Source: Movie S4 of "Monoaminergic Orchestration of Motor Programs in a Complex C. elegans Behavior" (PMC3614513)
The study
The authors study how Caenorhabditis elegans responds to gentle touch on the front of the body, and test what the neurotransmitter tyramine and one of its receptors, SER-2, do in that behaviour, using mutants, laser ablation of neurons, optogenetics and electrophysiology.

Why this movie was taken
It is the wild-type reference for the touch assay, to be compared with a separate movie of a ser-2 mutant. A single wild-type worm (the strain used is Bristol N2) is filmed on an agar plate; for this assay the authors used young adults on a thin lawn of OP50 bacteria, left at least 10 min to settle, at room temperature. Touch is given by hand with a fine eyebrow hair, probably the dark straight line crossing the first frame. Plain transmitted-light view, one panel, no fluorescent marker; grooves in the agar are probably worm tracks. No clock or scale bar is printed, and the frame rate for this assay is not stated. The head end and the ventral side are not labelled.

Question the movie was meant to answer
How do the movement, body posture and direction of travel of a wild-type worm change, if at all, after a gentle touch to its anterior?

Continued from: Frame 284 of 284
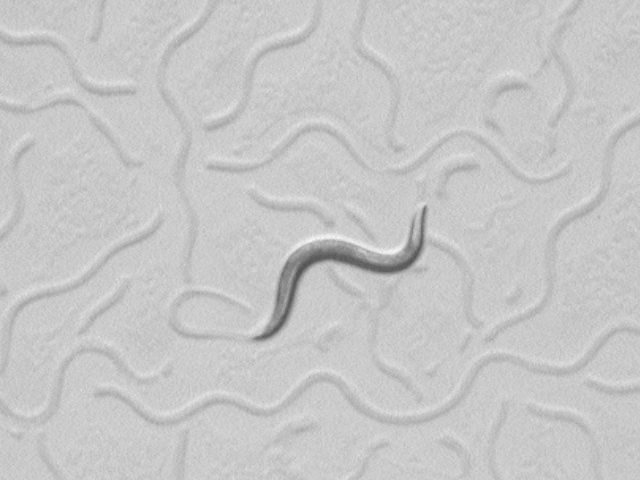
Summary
The worm crawls by alternating dorsal and ventral muscle contraction, with cholinergic motor neurons exciting one side while GABAergic D-type neurons relax the other. In other work, anterior touch activates ALM and AVM, which inhibit the forward premotor interneurons and activate the backward ones, while tyramine from RIM prolongs backing by inhibiting AVB through LGC-55 (PMC4562599). Here the animal crawls forward as the hair is drawn over its anterior half (frames 1-16) and nearly stalls as the hair leaves (frame 28). Backing is visible in the next new image (frame 32). It lasts through about frame 151, covers about 1.6 body lengths, and averages about a twentieth of a body length per new image, somewhat faster than the later forward crawl. The tail generates five bends on alternating sides while the head follows the path the body had taken, as expected if tyramine quiets neck muscle through LGC-55. The anterior body then curls (frames 152-160), the head touches the body and slides past the tail (by frame 188), and forward crawling follows. Regular alternation returns by frames 258-284. The stages are visible; the neurons and receptors behind them are inferred. A new image comes every fourth frame but the filming rate is unknown, so seconds cannot be given.

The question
For this one animal, the movie clearly shows that direction, posture and heading all change after touch. The worm switches from forward to backward crawling (frames 28-32), sustains a long reversal with little independent head movement (until about frame 151), makes a closed omega turn (frames 152-196), and crawls away about 150° from the direction in which its body first pointed. That new course nearly matches the direction in which it had been backing, so the omega turn lets it keep retreating along the same line with its head in front. Cause is answered only partly: the stall and reversal coincide with the hair's passage, but contact is never proved and there is no untouched control. Head quieting could partly be passive following. This movie alone cannot reveal SER-2's role. In the paper's matching movie, one *ser-2* mutant also makes a long reversal, but its head bends back without touching its body. That fits a role for SER-2 in the depth of the turn rather than in starting the reversal, though it is one animal of each kind.

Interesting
The head begins to leave the body's earlier path, and the anterior bend rounds, while the tail still leads (frames 144-151), before the clear curl at frame 152. Turning drive may begin before reversal ends. I am moderately unsure, because sideways slip could look similar. Curvature tracking with calcium imaging of RIM, AVA, SMD, RME and VD neurons, across many animals, would test it.

During the omega turn, the head slides along its own body before passing the tail (frames 168-188). The contact is fairly clear, but a function is speculative: touch or simple mechanical guidance might help set the exit angle. Exit angles could be compared in worms whose nose-touch neurons are silenced only during the turn.

The first large bend after the omega turn is toward the same side (frame 217), before a deeper opposite bend (frame 258). GABA inhibition by RME neurons in the head or VD neurons in the body may recover gradually, since SER-2 acts in both (PMC6062986), though ordinary undulation is at least as likely. Scoring bend order in many animals of known ventral side, with RME and VD imaging and *ser-2* rescue in each class, would separate these.

